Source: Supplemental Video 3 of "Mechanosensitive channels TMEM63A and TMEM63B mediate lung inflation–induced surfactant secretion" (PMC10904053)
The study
The authors ask how stretch of the lung is sensed by alveolar epithelial cells, namely the thin type 1 (AT1) cells used for gas exchange and the cuboidal type 2 (AT2) cells that make surfactant. They image calcium in whole mouse lungs kept ex vivo and ventilated through the trachea.

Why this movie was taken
It is one of a set comparing lung cell types. Ager-CreERT2 switches on a tdTomato-GCaMP6f fusion in most AT1 cells and about 10% of AT2 cells. Only the green GCaMP6f channel is shown (brighter when calcium rises); colour does not separate AT1 from AT2. It is a single widefield view, labelled post-ventilation and played at 5x speed. The related experiment used 200 µL breaths at 1 Hz for 5 min; that these exact settings apply here is likely but not stated. No clock or scale bar is visible in the frames supplied.

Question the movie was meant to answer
What does calcium do in these cells after mechanical ventilation stops, and in how many cells, where and for how long does any change occur?

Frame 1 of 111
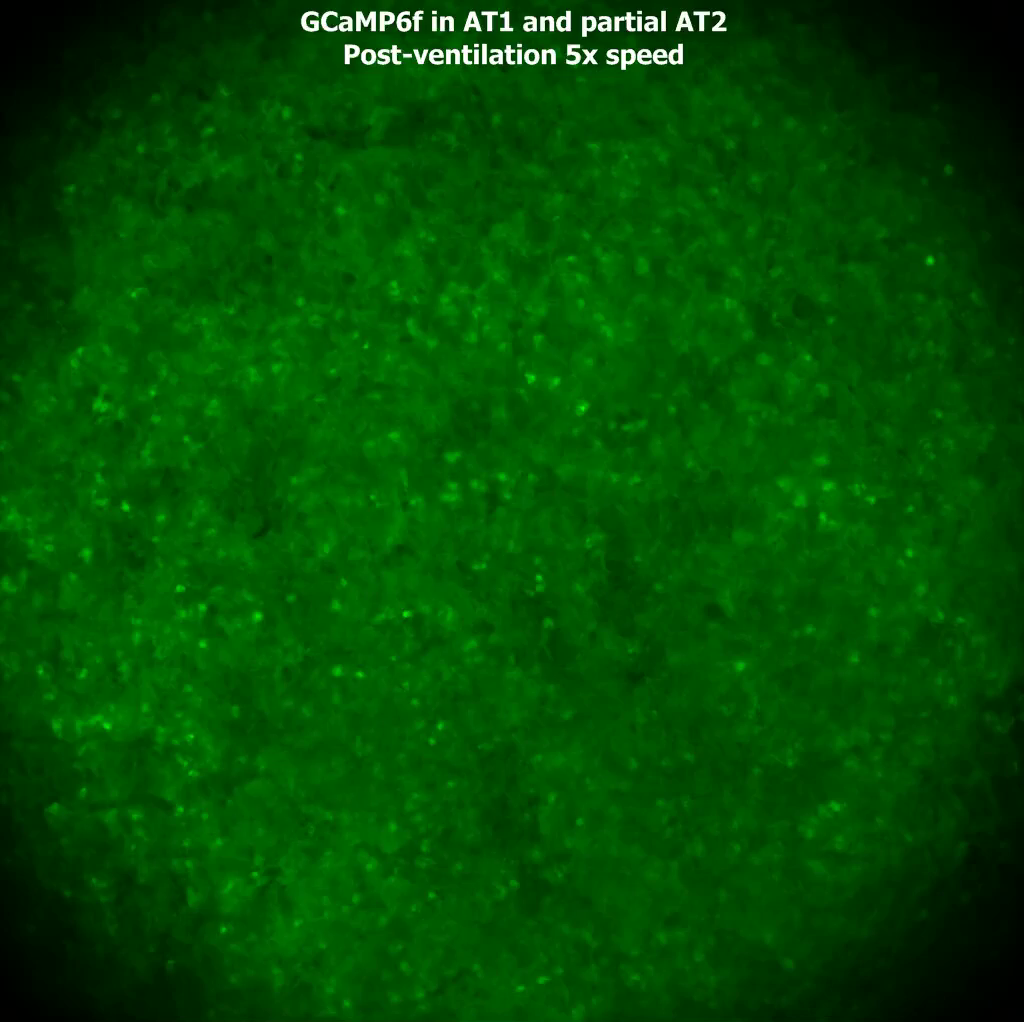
The alveolar epithelium lines the air sacs with two cell types. AT1 cells spread into sheets thin enough for gas exchange, while cuboidal AT2 cells sit among them and secrete surfactant. Each breath stretches this lining. In other work, stretch raises calcium in alveolar epithelium through mechanosensitive channels, ATP release or gap junctions, and calcium in AT2 cells promotes fusion of surfactant-filled lamellar bodies with the plasma membrane. The experiment asks whether a bout of ventilation leaves calcium activity behind once the breathing movements stop, and in which cells.

At this first post-ventilation frame, most of the epithelium shows a low, fairly even GCaMP6f signal, as expected if many thin AT1 sheets near resting calcium overlap through the depth of a widefield image. Scattered through it are many compact bright spots, some in small clusters. These are probably cell bodies, either AT2 cells or the thicker perinuclear part of AT1 cells; shape alone cannot settle which. Their brightness may mean raised calcium, but a thicker cell or more reporter would look the same, so only change over time will tell. Darker patches and streaks are probably vessels, airspaces or unlabelled cells. No tissue-wide calcium surge is evident, and this frame is the baseline for what follows.

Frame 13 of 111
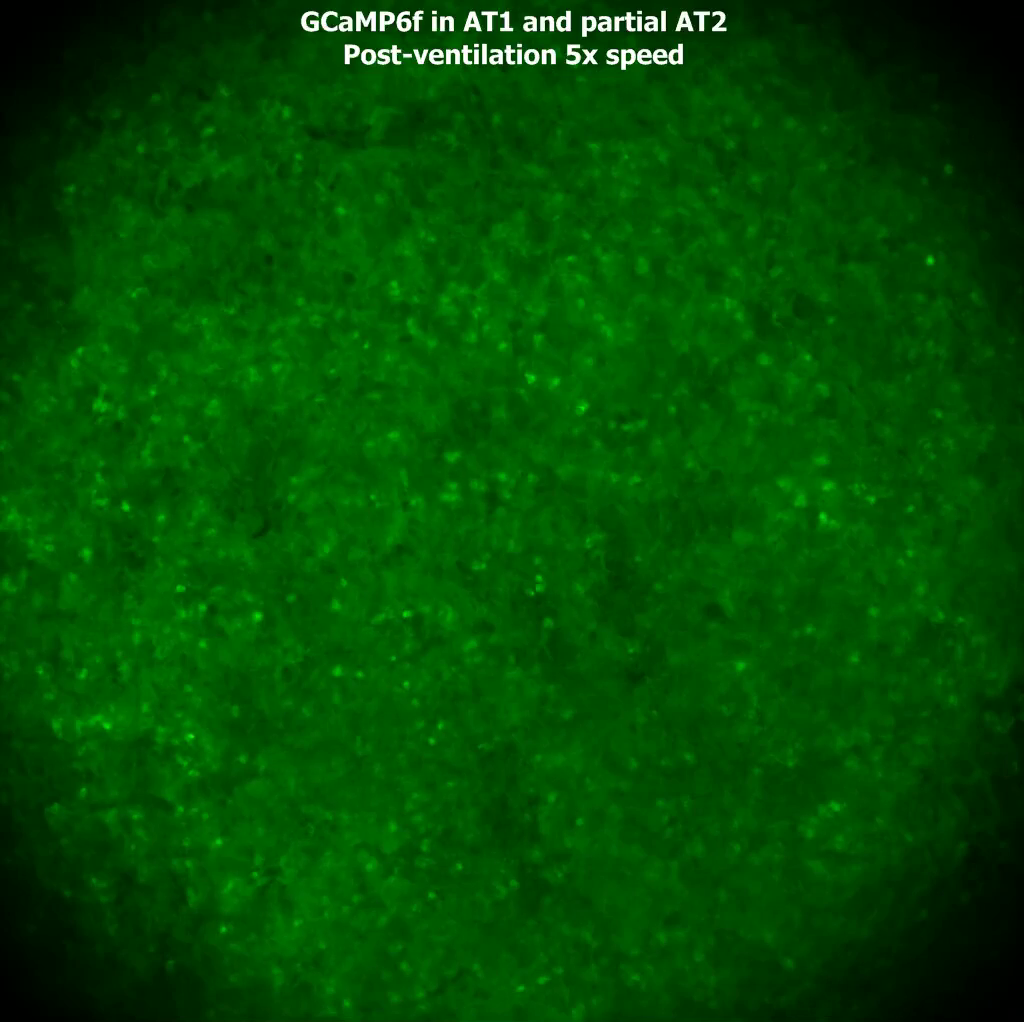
A small scattered set of alveolar epithelial cells is already changing calcium after ventilation, while most of the epithelium is level. Of roughly 830 compact spots, about eleven brighten and four dim clearly over this interval. A cell in the brighter patch near one tissue edge climbs steadily, and so does one in a cluster near the opposite margin. Other cells that started bright, one toward the upper part of the first edge and one beyond the cluster, lose part of their GCaMP6f signal. Calcium entry or store release would produce the rises, and pumps returning calcium to stores or out of the cell the falls.

The dimming cells were probably caught late in a rise that began before recording. Most other bright spots stay constant, so they more likely reflect thicker cell bodies or more reporter, although a calcium plateau would look the same.

The tissue holds still, so breathing movements have ended and single-cell changes are not motion. Cells change slowly and in both directions, and the AT1-like sheet signal stays level, so this is sparse activity with no tissue-wide surge or travelling wave.

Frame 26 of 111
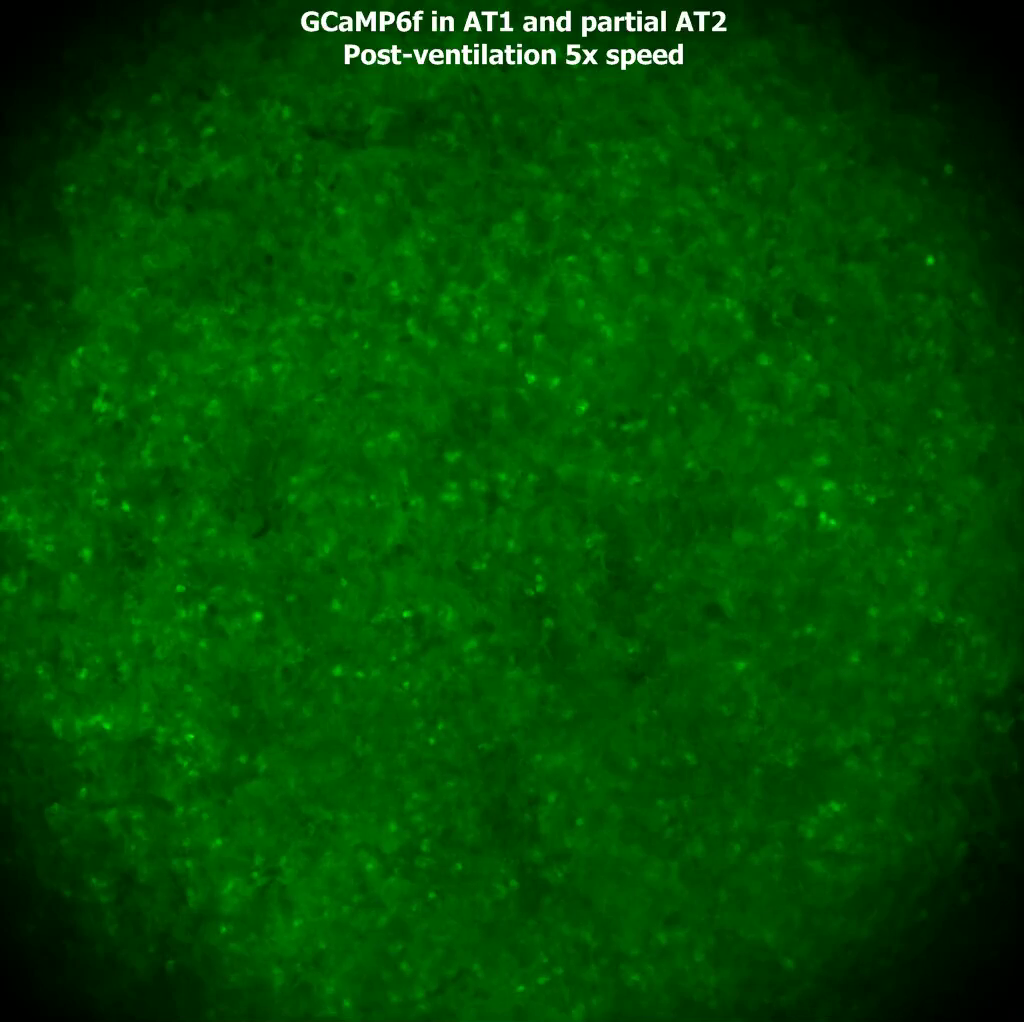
Several alveolar epithelial cells are now clearing calcium, while only a few start new rises. About sixteen compact spots have become clearly dimmer than in the first frame, each drifting down gradually, whereas only about four brighten strongly in this interval. Neighbours at the same depth stay level, so this local dimming fits pumping of calcium into stores or out of the cell better than bleaching or a focus change. These cells may be recovering from activity that began during or just after ventilation, although recording started too late to show it.

The clearest new event is in the cluster near the margin opposite the brighter patch, where one compact cell roughly doubles its signal above the local background. The adjacent cell was already bright, so this pair rises in sequence. Calcium or ATP could have passed between them, but chance timing in two active neighbours would look the same, and the response does not extend beyond the pair.

Most bright spots keep their level, which supports thickness or reporter amount as the source of their brightness. The AT1-like sheet signal is also steady, though weak transients there could be hidden by out-of-focus light.

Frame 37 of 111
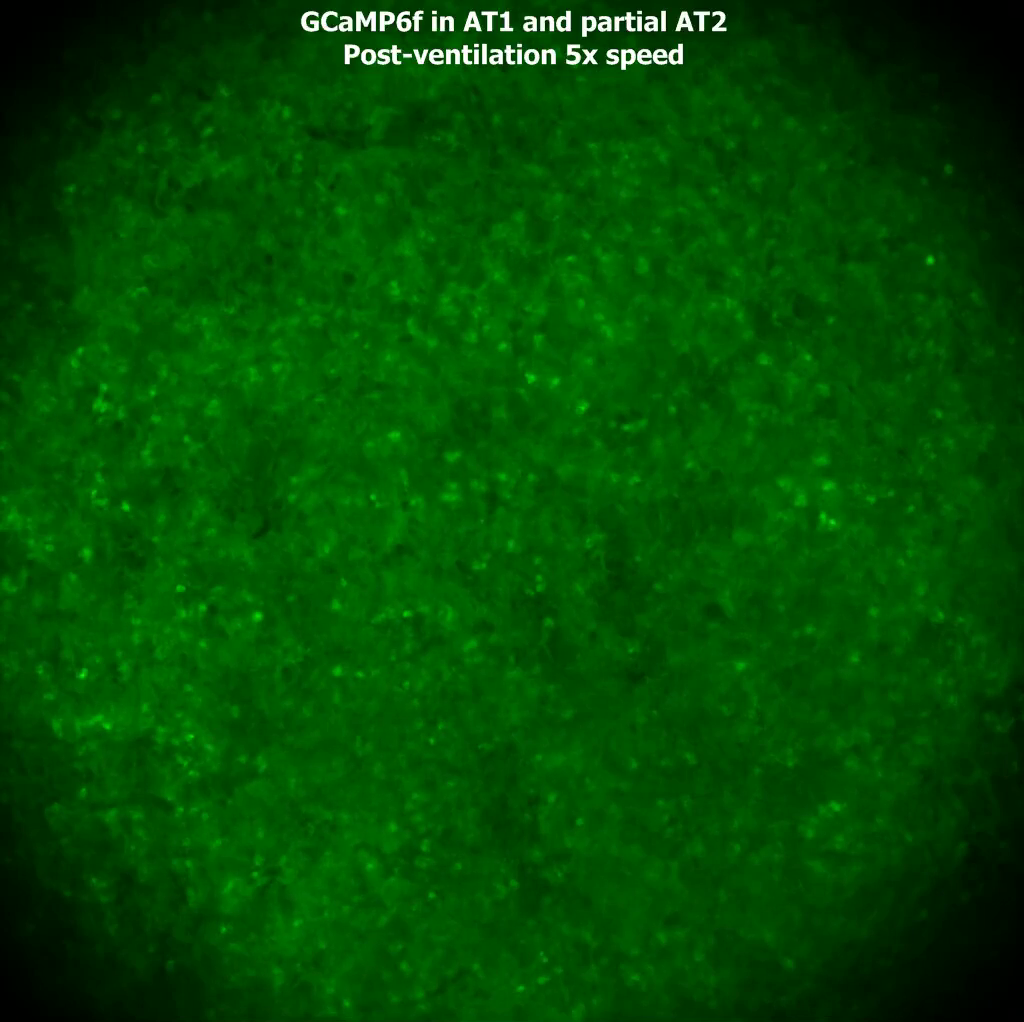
More alveolar epithelial cells raise calcium as others clear it. A compact cell beside the brighter patch climbs from early in the interval to a clear high at its end, another farther along the same tissue edge nearly doubles its signal above background, and one within the patch starts to rise. About eight spots in all brighten clearly. These gains outlast flicker and the cells stay in place, so calcium entry or store release is the likely cause; GCaMP6f cannot tell the two apart.

A cell just below the patch, bright earlier, falls well toward background, and in the cluster at the opposite margin the first of the two adjacent cells declines while its neighbour is still high. Rise and later fall in the same cell show that part of the compact brightness is real calcium signalling rather than fixed thickness.

The risers lie among cells that stay level, so no wave through gap junctions or ATP is visible. Their rounded outlines would fit AT2 cells, but thick AT1 cell bodies remain possible. Activity is sparse and scattered, and this movie alone cannot show whether earlier stretch caused it.

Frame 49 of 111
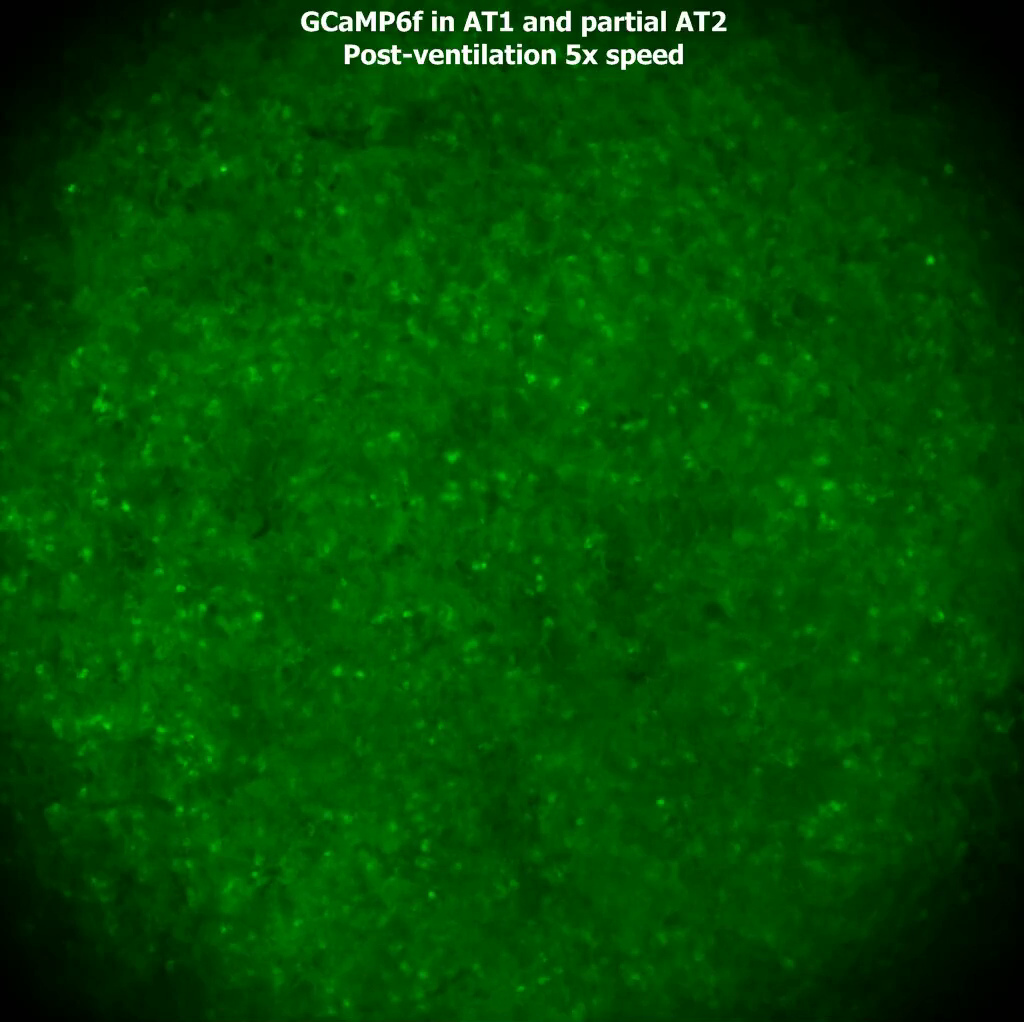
Calcium activity picks up: about thirty-five compact spots brighten clearly in this interval, more than in all the earlier intervals together, and they are scattered across the tissue. Two cells near the upper margin rise steeply, each going from faint to bright within several frames, and others do the same in the centre, near the lower margin and in the brighter patch. So steep a local rise, with neighbours in place and level, fits calcium entry or store release within individual cells. One of the two upper-margin cells has already begun to dim.

The cell beside the brighter patch has fallen back to about the level it rose from, and both adjacent cells in the cluster at the opposite margin are dimming, as expected when pumps clear calcium. Their rises and falls are therefore true transients.

The active cells remain a small share of the compact spots. Most are well separated and no front links them, so independent firing is more likely than a wave through gap junctions or ATP. The sheet-like signal stays level. Whether stretch left these cells excitable, or they fire spontaneously, remains open, as does AT1 or AT2 identity.

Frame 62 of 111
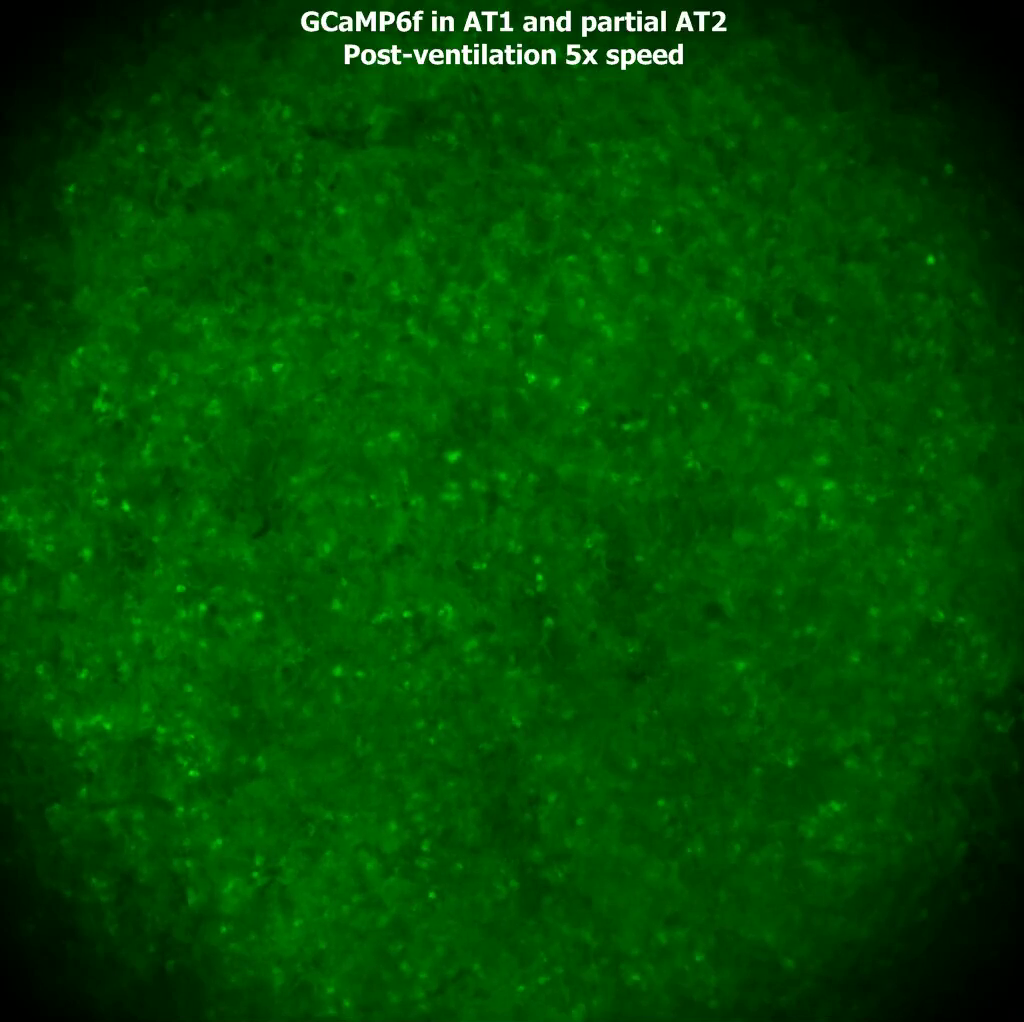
Calcium activity keeps changing hands, with about eighteen compact spots brightening and as many dimming. The two upper-margin cells bright in the previous frame fall steeply, as expected if pumps return calcium to stores or out of the cell. A compact cell in the central region does the opposite: it was already rising, keeps climbing and is near its highest now.

Within the brighter patch, a cell roughly doubles its signal above background about midway through the interval and stays high. It is not the cell beside the patch that rose earlier, which stays low. A cell in the upper part of the tissue also rises strongly. Below the patch, a cell that was bright early on and then faded becomes bright again, so at least one cell fires repeatedly, as it would if its stores refill or its entry pathway reopens between events.

Neighbours of these cells stay level and in place, with no visible wave passing between them. The balance of rises and falls suggests a turnover of active cells rather than a spreading response. The sheet-like signal is unchanged, and whether earlier stretch caused these events remains open.

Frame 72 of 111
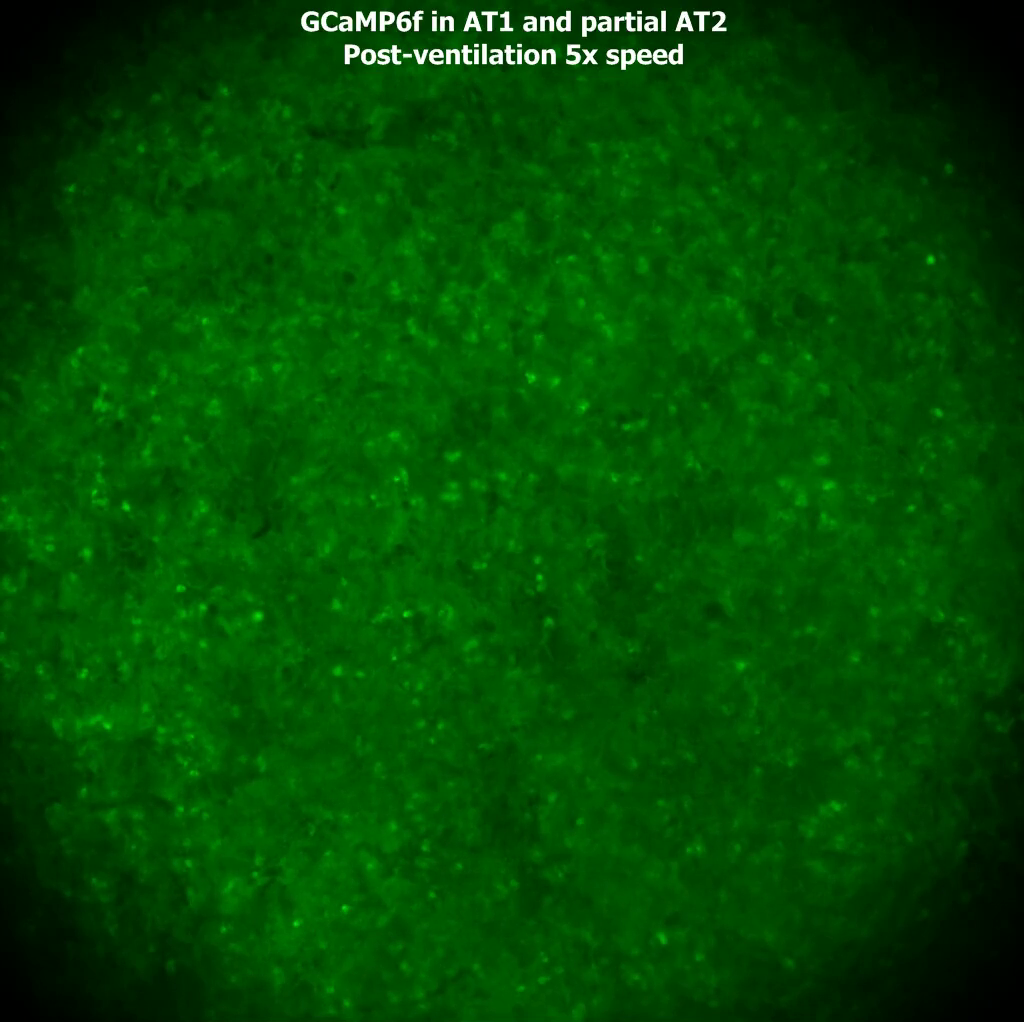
Individual alveolar epithelial cells are still raising and clearing calcium out of step with one another: about twenty compact spots brighten and seventeen dim over this interval. The central cell that was near its peak holds its GCaMP6f signal for much of the interval and then fades, as expected when pumps return calcium to stores or out of the cell. A short distance away, a spot that was almost invisible becomes bright, and three compact cells near the lower tissue margin rise strongly. Another rises near the margin opposite the brighter patch. These are large, local rises in cells that stay in place.

The nearby central rise could reflect local ATP signalling, but the cells between show no ordered brightening, so independent timing is at least as likely. In the brighter patch, the cell that rose in the previous interval is declining while most of its neighbours stay level, so the patch as a whole is not entering a coordinated response. The AT1-like sheet signal is also unchanged.

Rises and falls nearly balance, which fits steady turnover of active cells, whether spontaneous or left by stretch, rather than build-up.

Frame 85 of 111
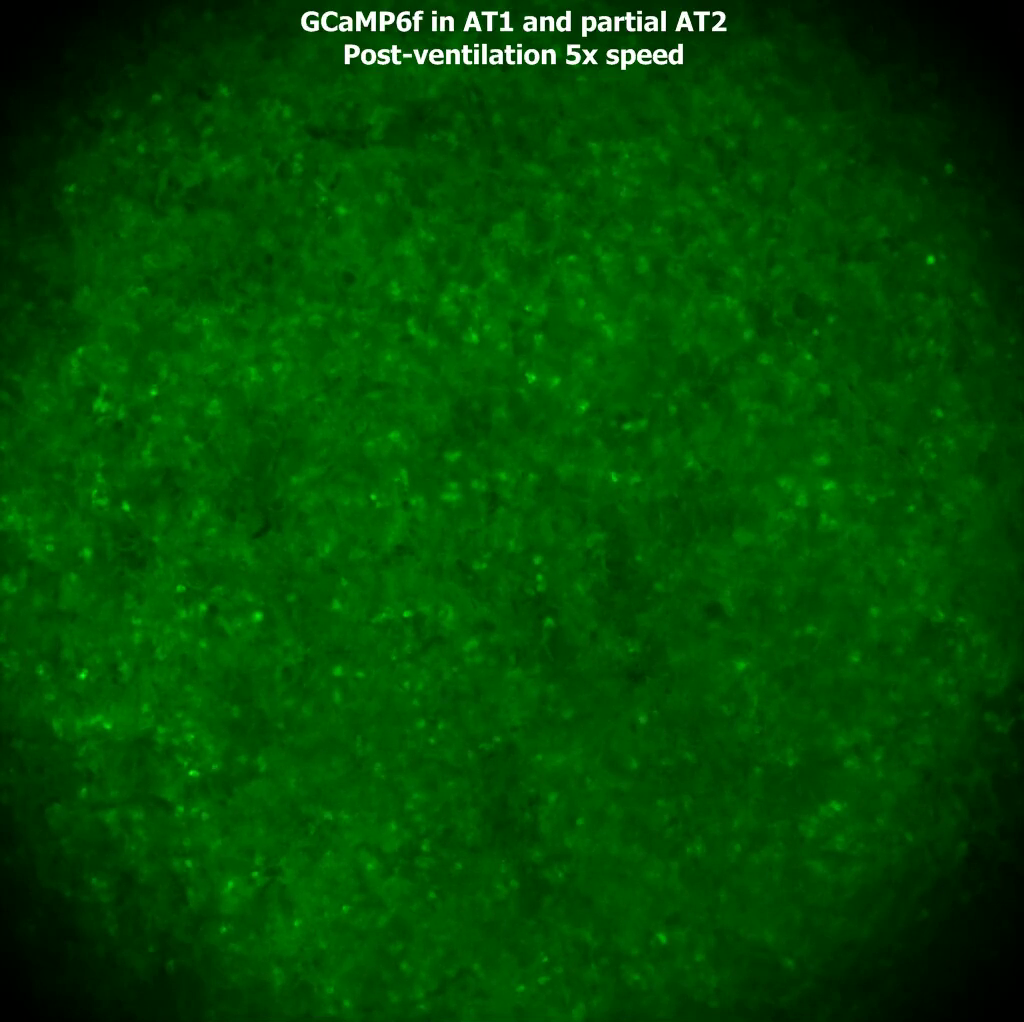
Two cells that fired earlier now fire again. The compact cell in the brighter patch, which had risen and partly dimmed, brightens once more early in the interval and holds a high plateau to its end. The cell beside the patch, which rose and fell much earlier, climbs late to its highest level so far and is still high. Repeated transients in the same two cells suggest that they can recharge, by refilling stores or by renewed entry through the membrane. Both stay in place, so movement is an unlikely cause.

The later rise could be a delayed response to ATP from the first cell, but many cells lie between them and none brightens in order, so independent firing is more likely. Elsewhere about sixteen other compact spots brighten, while the central spot and the lower-margin cells that rose in the previous interval are fading, so the active set keeps changing without clearly growing.

The AT1-like sheet signal stays level. This sustained but sparse activity shows no sign of dying out yet, though with no pre-ventilation view of this tissue the movie alone cannot tie it to stretch.

